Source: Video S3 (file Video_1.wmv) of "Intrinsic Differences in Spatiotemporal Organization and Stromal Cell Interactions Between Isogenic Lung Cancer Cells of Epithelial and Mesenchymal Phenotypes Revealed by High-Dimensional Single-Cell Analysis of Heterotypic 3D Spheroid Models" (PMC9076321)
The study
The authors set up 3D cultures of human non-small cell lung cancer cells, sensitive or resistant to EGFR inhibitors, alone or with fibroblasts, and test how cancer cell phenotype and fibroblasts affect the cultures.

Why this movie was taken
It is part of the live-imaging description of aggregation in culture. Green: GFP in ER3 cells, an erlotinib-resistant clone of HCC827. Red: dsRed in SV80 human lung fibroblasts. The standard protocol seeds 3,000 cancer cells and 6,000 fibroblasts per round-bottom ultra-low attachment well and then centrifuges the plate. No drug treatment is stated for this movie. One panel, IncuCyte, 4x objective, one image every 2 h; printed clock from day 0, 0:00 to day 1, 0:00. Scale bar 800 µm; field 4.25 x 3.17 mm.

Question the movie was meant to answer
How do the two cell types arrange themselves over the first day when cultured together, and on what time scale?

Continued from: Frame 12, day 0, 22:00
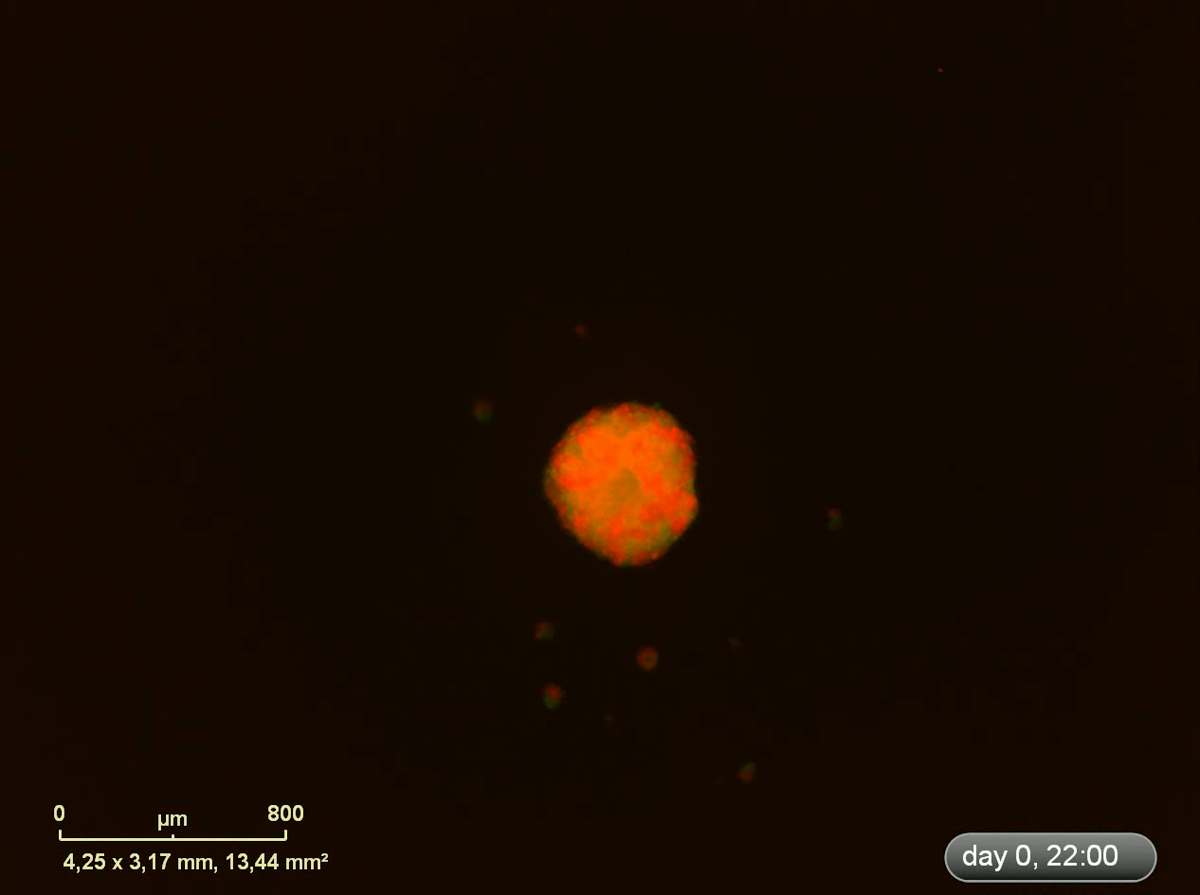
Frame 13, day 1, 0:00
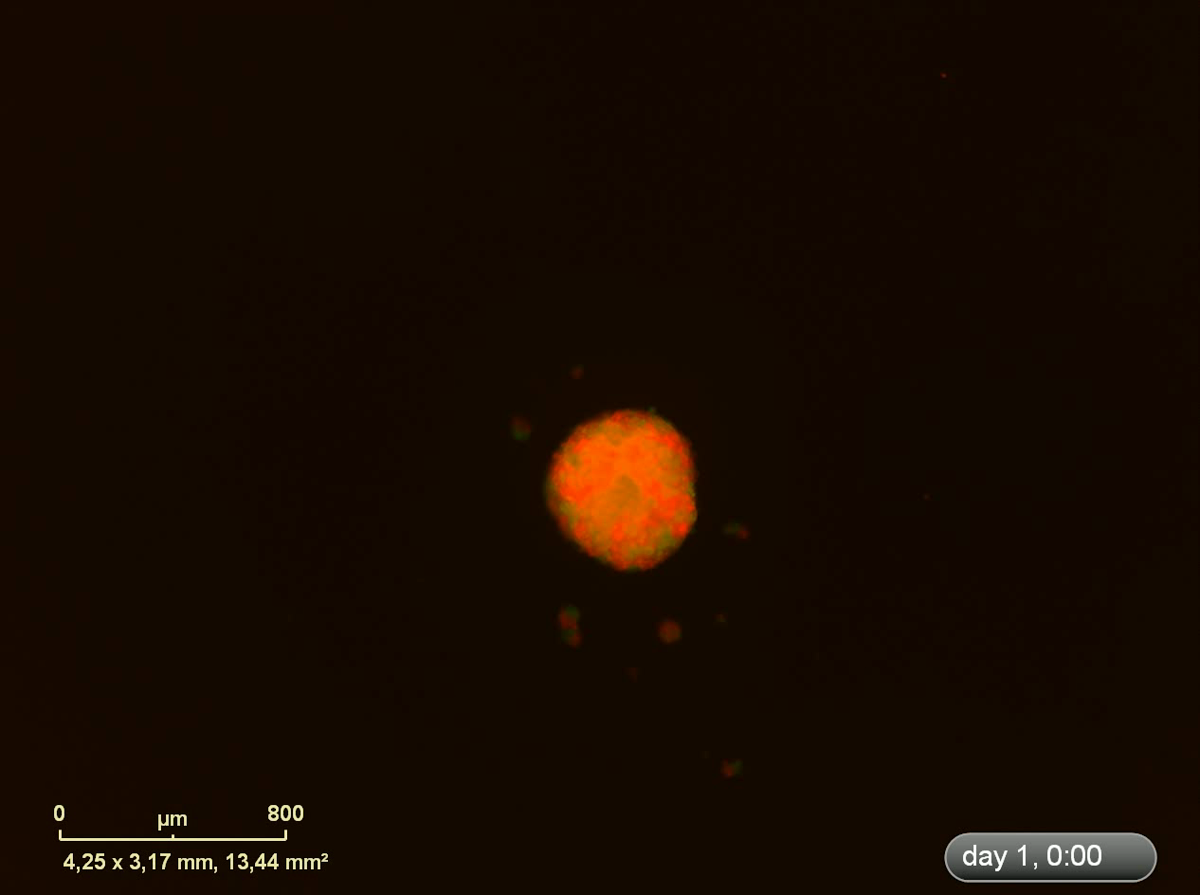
The aggregate holds its size, about 550 µm across, while its surface settles: the dsRed-rich shoulder flattens further and its flanking notch shallows, as expected if surface tension is smoothing the joined cells into the body. ER3 patches at the rim and the weak-dsRed, GFP-rich centre persist, so a day of co-culture gives a compact mixed body with no clear sorting beyond the uneven mix it was seeded with. Most compaction came within six hours. That pace matches the companion culture of SV80 cells alone, which reaches a similar size, whereas ER3 cells alone are still about 0.9 mm across, ragged and shrinking at one day. The fibroblasts therefore probably set the speed and draw the ER3 cells in with them, although seeding numbers for those cultures were not checked.

Outlying clusters now all move inward, by roughly 60 to 350 µm if correctly matched. Movement from opposite sides argues against one-way flow and favours sliding toward the well's lowest point. Several paths veer beside the body, which weakens direct attraction. Two mixed clusters now touch as a doublet but remain distinct; chance contact comes first, and fusion, if it follows, would need time for junctions to strengthen.

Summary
ER3 cancer cells and SV80 fibroblasts, denied a surface to spread on, bind each other and draw a loose layer into one compact body. Adhesion carrying actomyosin tension is the likely mechanism, though neither was measured. At 0:00 the cells form an interspersed disc about 1.6 mm across, with a mild excess of ER3 cells at its centre. By 2:00 it has shrunk to about 1.2 mm and torn into clumps and strands; by 4:00 these have rejoined into a mass of about 0.85 mm, and by 6:00 it measures about 0.68 mm. Roughly 90% of the day's footprint loss occurs in those six hours. Between 4:00 and 6:00 the whole body also shifts about 130 µm. It then consolidates and rounds, drawing in its lagging upper lobe between 10:00 and 18:00, and eases from about 570 to 550 µm after 18:00. Neighbouring clusters join late: one caps the left margin by 18:00 and another flattens into the opposite side by 22:00. Untethered clusters stay outside, and move inward in the last hours, probably by sliding or fluid flow.

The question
The movie answers the time scale clearly and the arrangement partly. Gathering takes about six hours (0:00 to 6:00), and rounding and consolidation continue until about 18:00, with little size change afterwards. Both cell types enter the same body: they are interspersed at 0:00, and ER3 patches remain at the rim beside fibroblasts at 10:00, 18:00 and day 1, 0:00. No complete core-and-shell sorting is visible. Internal arrangement stays unresolved, because a widefield projection adds signal through the depth and strong dsRed can mask GFP.

The paper's single-type movies suggest what drives compaction. SV80 cells alone shrink on nearly the same course (footprint about 0.35 mm² at 6:00 and 0.25 mm² at one day, against 0.36 and 0.24 here) into a smooth round body. ER3 cells alone hardly shrink in two hours and are still ragged and about 0.9 mm across at one day. Fibroblasts therefore probably do most of the pulling, although seeding numbers there may differ and force was not measured. Faster spheroid formation with fibroblasts is also reported for other lung cancer cells (PMC10742261).

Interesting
1. A central zone about 100 µm across, distinct from 10:00, has dsRed about a fifth weaker than its surroundings but GFP at least as strong. A pit or thin region should dim both, so it is probably ER3-rich. GFP relative to dsRed is already highest at the centre at 0:00, so the zone is probably inherited from seeding rather than made by sorting. Confidence is moderate, since GFP there is near its display ceiling. Swapping the order of seeding, or confocal imaging of cleared spheroids from 0:00, would decide.

2. A cluster touching the body by about 16:00 stays round at 18:00, yet is absorbed by 22:00. Fusion may wait for junctions to mature. This is moderately sure, from one clear case. Frequent imaging of paired aggregates, with cadherin or integrin blockade or myosin inhibition, would test it.

3. GFP and dsRed signals often occupy separate patches at the rim and in small clusters, and within the body the two become weakly opposed at the scale of tens of micrometres from about 12:00 to day 1, 0:00. Like cells may prefer each other locally without sorting globally. Movement between channel exposures is a poor explanation once the body is nearly still, but masking by depth and display saturation keep confidence low. In other cancer-fibroblast spheroids, mesenchymal-like cancer cells favour lasting mixing and epithelial-like ones a fibroblast core (PMC13684131). Confocal neighbour counts, compared against randomised cell labels and between epithelial and mesenchymal clones, would test it.

